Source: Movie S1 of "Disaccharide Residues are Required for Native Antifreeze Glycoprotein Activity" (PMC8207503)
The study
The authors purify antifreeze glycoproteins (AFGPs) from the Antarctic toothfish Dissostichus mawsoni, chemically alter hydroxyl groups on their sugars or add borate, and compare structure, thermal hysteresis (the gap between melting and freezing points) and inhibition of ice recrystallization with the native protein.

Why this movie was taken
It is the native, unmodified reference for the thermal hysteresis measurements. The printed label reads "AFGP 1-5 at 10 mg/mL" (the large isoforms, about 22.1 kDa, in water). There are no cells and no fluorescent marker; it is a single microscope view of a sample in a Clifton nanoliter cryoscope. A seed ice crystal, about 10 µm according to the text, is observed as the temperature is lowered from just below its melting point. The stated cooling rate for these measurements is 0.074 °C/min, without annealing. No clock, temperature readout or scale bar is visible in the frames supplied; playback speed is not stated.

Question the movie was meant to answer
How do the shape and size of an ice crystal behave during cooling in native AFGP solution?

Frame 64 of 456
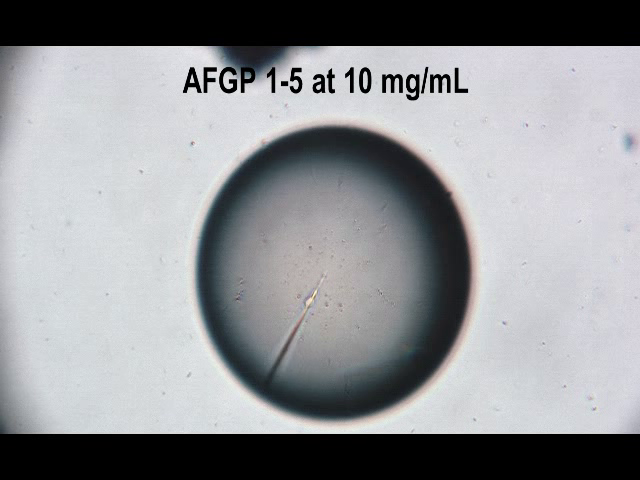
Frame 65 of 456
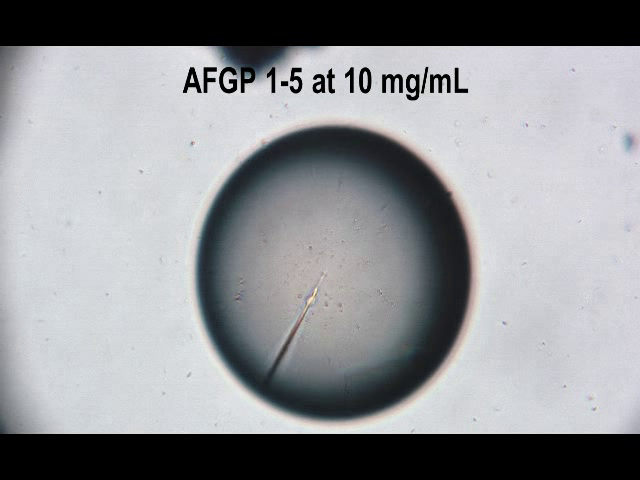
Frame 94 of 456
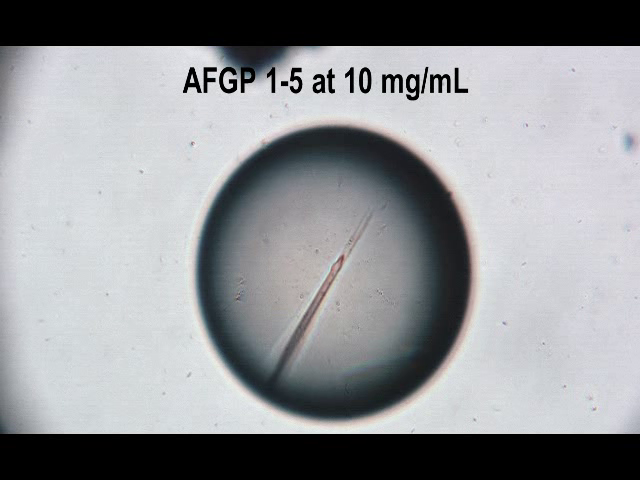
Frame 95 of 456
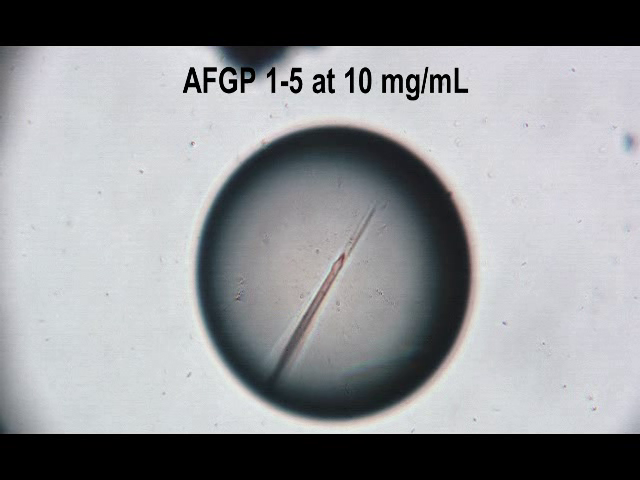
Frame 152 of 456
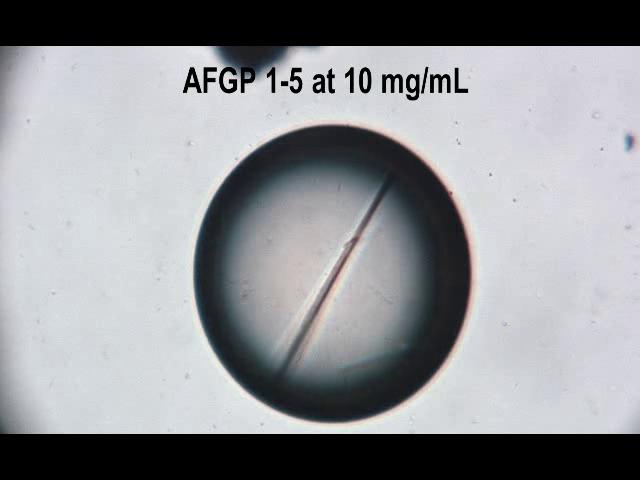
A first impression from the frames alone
The seed is carried about a quarter of the droplet across, then stops once the needle spans the droplet. Frames: the bulge stays put to about frame 52, slides inward along the needle axis while the arm behind it lengthens, slows after the inner tip enters the far margin (about frame 114), and holds its place from about frames 152 to 201. Total travel on the sheets is roughly a quarter of the droplet diameter. Inference: ice is added at the hidden rim end, which is braced on the droplet surface, so early elongation comes largely from the base. When the inner tip meets the far boundary, the crystal becomes a wedged strut and both ends then extend outward. Tip position alone would therefore give a wrong growth rate in a hysteresis assay.

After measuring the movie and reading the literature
Ice seed slides as its needle spans droplet
In 2 of 5 movies, both with fine ice needles, the original seed crystal slides away from the droplet edge that its needle reached first, by a quarter of the droplet here and 7% in the other; why it slides is not shown.

In this movie an ice seed sits off-centre in a droplet of native antifreeze glycoprotein. A thin arm appears between it and the nearer edge and thickens. From about frame 52 the seed slides away from that edge along the needle. It is one continuous structure throughout and travels about 70 px, 24% of the droplet axis. Outside marks stay put, as do most distant specks, so this is not camera drift.

Two things remain untested or went the other way. First, where the ice is added cannot be seen: the rim end is hidden, and no mark on the rim-side arm was found moving with the seed; marks there are still, or move in a graded way. Second, contact order does not always predict motion. With the ipp variant one tip reached its margin clearly before the other, yet the seed moved at most 1.5 px.

Across the paper's five movies, the sliding is clear in two: native, and ald, where the seed moves about 19 px away from the margin its arm reached first and further off centre. AFGP-8 shows about 5 px, half of it across a refocus; car and ipp show none. The two clear cases are those with fine spicules; car and ipp have thick bipyramids. Two movies are too few to make that a rule.

The motion has phases. Until frame 80 the inner arm rides with the seed. At about 88-108 the inner tip advances about 40 px and the seed about 16, so tip growth then dominates. "Base growth" can therefore hold only for the first phase. The seed pauses at 118-130 as the far tip is in the margin, shifts 6 px more around a refocus, and then holds.

The best explanation, about even odds, is that ice added at the end braced on the interface pushes the crystal in these two movies. The main rival is wedging by the thickening arm, since thickening and motion begin together. The seed's focus change means depth motion or tilt also contributes.

The paper's text, Figure 4, Figure S12 and movie legends report spicules reaching the interface and thickening, but not seed displacement. The nearest known result is the force of confined salt crystals, which vanished at hydrophobic walls. Spicular bursts are known. What is left as new is the directional sliding, in 2 of 5 movies. It matters for reading growth speed from tip position, not for the paper's hysteresis values.

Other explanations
1) Wedge: thickening of the rim-side arm in the narrowing margin squeezes the needle inward. For: thickening and motion begin together. Against: nothing decisive. About 22%.
2) Lift-off or tilt: the seed leaves the debris plane and the needle slides to a new chord. For: the focus change. Against: ald moves further off centre. About 12%; may add to the main cause.
3) Flow or capillary pull. For: some near specks move; side specks may lie in another plane; in ipp contents drift about 9 px without the seed. Against: most distant specks here do not move. About 9%.
4) Parallel spicules sliding past each other. For: graded marks on the rim arm and the authors' description of parallel bundles. Against: only one bulge, continuous with its inner arm. About 5%.
5) Drift or refocus. Excluded as the cause before frame 135; may explain part of the 6.5 px at 130-145 and of the AFGP-8 shift. About 2%.

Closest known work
Nearest: PMC4974634 (passages opened): a salt crystal growing in confinement exerts force on walls and can lift a load through a wetting film. Same idea; differs in salt between glass plates, force not translation, and it found no detectable force with hydrophobic walls, which counts somewhat against bracing on oil.
PMC3481565 (passages opened): c-axis spicular burst from bipyramid tips, droplets in oil, crystal location hard to control; no displacement on contact in the passages read.
PMC4233703 (passages opened): burst scored from video; no displacement in the passages read.
PMC8207503 (source, passages opened): same movies, spicules to the interface; no displacement.
PMC5338005 (abstract only): free ice growth with AFGP; no confinement.
Left as new: directional seed displacement during spicule growth in an AFGP droplet, 2 of 5 movies. Seven searches found no report of it in the open literature; closed papers were not searchable.

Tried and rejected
First adaptive tracker slid off the seed (44.5 px), and a second stepwise track stayed behind it; both replaced by interval matching and kymographs. ald template locked on static specks, replaced by strips and kymograph. First axes for S3-S5 misplaced, corrected. Tent fit of bipyramid vertices too noisy, replaced by chained matching, which cut AFGP-8 from 8 to 5 px and ipp from 5 to at most 1.5 px; the AFGP-8 speck track is unreliable after frame 967 (correlation 0.63). A rule that contact order always sets seed motion: rejected by ipp. Camera drift, splices and a newly formed bulge: rejected.

